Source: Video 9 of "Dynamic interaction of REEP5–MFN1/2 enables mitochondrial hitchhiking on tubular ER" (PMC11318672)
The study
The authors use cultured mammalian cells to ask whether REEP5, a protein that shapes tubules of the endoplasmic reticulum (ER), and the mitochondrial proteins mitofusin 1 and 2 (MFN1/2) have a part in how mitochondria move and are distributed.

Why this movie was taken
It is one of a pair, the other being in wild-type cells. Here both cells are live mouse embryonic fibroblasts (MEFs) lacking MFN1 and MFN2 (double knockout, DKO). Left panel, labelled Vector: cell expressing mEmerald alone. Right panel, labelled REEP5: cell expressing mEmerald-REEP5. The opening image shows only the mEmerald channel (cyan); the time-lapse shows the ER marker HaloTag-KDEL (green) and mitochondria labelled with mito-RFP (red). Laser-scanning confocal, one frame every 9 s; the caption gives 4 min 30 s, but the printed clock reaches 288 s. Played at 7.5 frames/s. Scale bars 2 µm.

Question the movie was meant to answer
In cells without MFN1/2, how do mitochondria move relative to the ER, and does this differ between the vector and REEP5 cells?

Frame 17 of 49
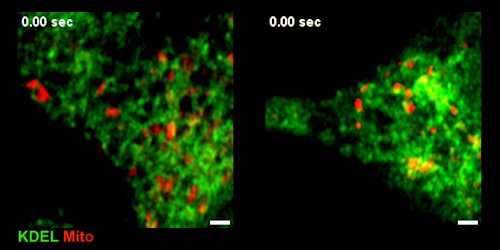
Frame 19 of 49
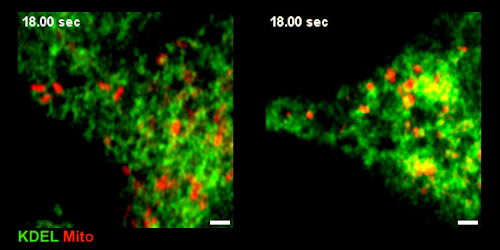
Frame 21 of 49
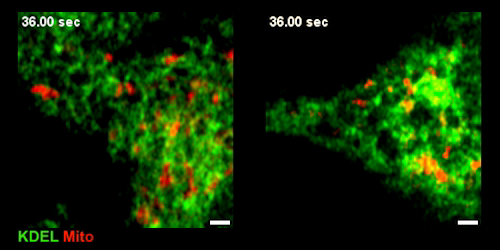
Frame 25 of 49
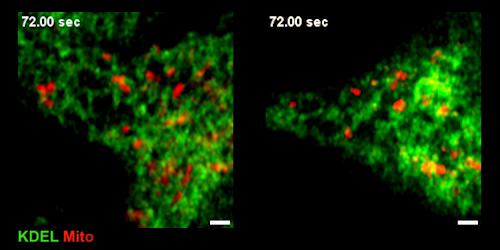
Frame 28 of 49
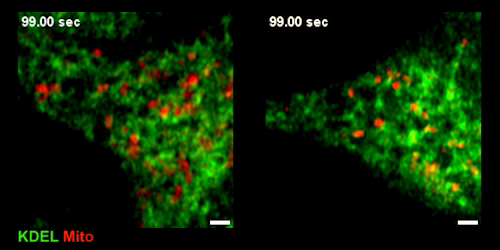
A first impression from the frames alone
Two dense ER patches in one cell hold mitochondria very differently: one is bordered by them, the other is filled. Seen: through the first 45-72 s mitochondria sit along the flank of the upper dense ER patch, while its interior has few distinct mitochondria. The patch loosens around 90-99 s, and KDEL becomes dense again in about the same place by 162-207 s, again bordered by a row of mitochondria. The lower dense region is instead packed with mitochondria at 0-72 s and 189-252 s. Inference: dense ER alone does not recruit mitochondria, so the two patches may differ in kind, such as a tight tubule matrix or sheet stack that excludes organelles versus ER that carries tethers or converging tracks. The yellowish cast of the upper patch at 18-45 s could hide out-of-focus mitochondria or signal bleed-through. This contrast inside one cell goes beyond the average-overlap result in the notes.

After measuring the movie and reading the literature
Dense ER patch was filled, not merely bordered
In one cell lacking mitofusins, the dense ER patch said to keep mitochondria at its edge had more mitochondrial-channel signal inside than around it in 10 of 10 early frames, although the very brightest mitochondria were at its flank and in a second, lower cluster.

This is one cell in one movie, without z-stack, bleed-through control or unclipped ER channel, so mechanisms are untested. The claim was that this mitofusin-null, REEP5-expressing fibroblast has two dense ER patches, an upper one that mitochondria border but do not enter and a lower one they fill.

Both areas exist, and the brightest mitochondria do favour the flank of the upper one: above threshold 200 its interior exceeds its left border in only 2-3 of 10 early frames. But the red channel shows that the interior is not empty. At thresholds 60 and 100 it holds more red than its surroundings in 10 of 10 frames at 0-81 s, at 150 in 8 of 10, and red falls from centre to edge. Early occupancy is 0.43 against 0.54 below, a gap matched or exceeded by 60% of dense pairs in the same cell. Saturated green next to dim red reads as yellow-green in the merge, which probably explains the first reading (inference).

A larger difference appears after the upper patch loosens at 81-99 s and loses red and green together: 0.07-0.18 against about 0.45. Loss of red as ER loosens is the opposite of exclusion by tight ER. It is not a whole-field focus change: sharpness elsewhere is constant. Movement out of the section or dispersal cannot be told apart.

One inference holds here: ER density alone does not set mitochondrial content. At matched green the lower patch is far redder (126) than the upper (29-44) or the rest of the cell (30-36). The odd region is thus the lower cluster, while below clipping the upper patch resembles ordinary ER. The lower area was chosen because it looked full, and 7% of dense pairs differ as much.

Against my reading: bleed-through is not excluded. Red follows green finely in the upper patch, and subtracting 30-40% of green widens the early contrast to 0.33 v 0.56 or 0.23 v 0.51. Against bleed-through alone, many saturated-green pixels elsewhere lack red, and the upper patch is redder at matched green 225-250 (85 v 46).

Wild-type REEP5 cells in Video 8 (one panel) show similar spread between dense areas. The paper uses this film for directional movement only, and none of the figures viewed analyses ER patches. The nearest opened study warns about confocal overlap after Mfn2 loss; only the single-cell time course is left as new. I conclude that bordered-versus-filled as a difference in kind is not shown.

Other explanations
1. Bleed-through of KDEL makes the dim red (about 30%; would rescue part of the reported contrast). For: red follows green in time; same-frame fine-scale red-green correlation in the upper patch 0.20 early, 0.25 late, falling at lag 1, while the lower patch gives 0.02 and 0.18; the subtraction above. Against: elsewhere 24% of early saturated-green pixels have red <20; at unclipped green 225-250 the early upper patch is redder than the rest (85 v 46); between 18 and 27 s upper red falls 147 -> 91 with green 240 -> 235, though clipping and shared flicker weaken this; after subtracting 30% the early interior (0.33) is still above later periods (0.05-0.15).
2. A tight matrix or sheet stack excludes mitochondria (about 10%). For: brightest puncta on the flank, few inside. Against: red is lost, not gained, when the ER loosens. If rival 1 is true this rival becomes more likely.
3. Chance position of one mitochondrial cluster (about 10% alone, compatible with the best explanation). For: 7% of dense pairs differ as much over the whole film, and the two areas were chosen after looking. Against: the cluster stays near one site through most of 288 s.
The REEP5 still ranks lower above upper (91st v 52nd percentile) but is unaligned and of unstated time; it does not decide.

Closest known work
Nearest opened: PMC3460865 (passages). Mfn2-KO MEFs with GFP-ER and RFP-mitochondria; EM shows more ER-mitochondria juxtaposition, and the authors warn that confocal colocalisation and luminal ER probes mislead here. Same: mitofusin loss, type of two-colour image, pitfall. Differs: single KO, fixed, cell averages. Left as new: only the single-cell, two-patch time course.
PMC8732269 (opened, passages): organelles, mitochondria included, largely follow dense perinuclear ER set by CLIMP63/p180/KTN1. Same: red rises with ER density in this cell (Spearman 0.73). Differs: whole-cell scale, mitofusins present.
PMC6931119 (opened, passages): ER tubules, matrices and sheets as distinct domains; nothing in the passages on mitochondrial exclusion.
PMC10830423 (not opened): molecular subdomains of contact sites. PMC6528812 (dense tubular matrices, from memory) was unavailable: a lead only.

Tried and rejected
Whole-field defocus as the cause of the 81-99 s loss: my first draft leaned on it; the sharpness test with a blur control does not support it. Tracking patches by green peak: the lower peak hopped, so occupancy appeared to vanish at 90-126 s; fixed discs and local centroids used instead. LoG puncta counts give 2.3-4.2 (upper) v 4.2-4.5 (lower) per period and barely separate the patches early (4.22 v 4.44). Radial profile at 90-153 s gives an emptier centre (0.00 v 0.13 at 12-16 px), but the centre is also dimmer in ER, and segmenting the remaining dense pieces gives inside > band again (6-8 of 8 frames at level 170). Dense discs in Video 8 gave no isolated pair.

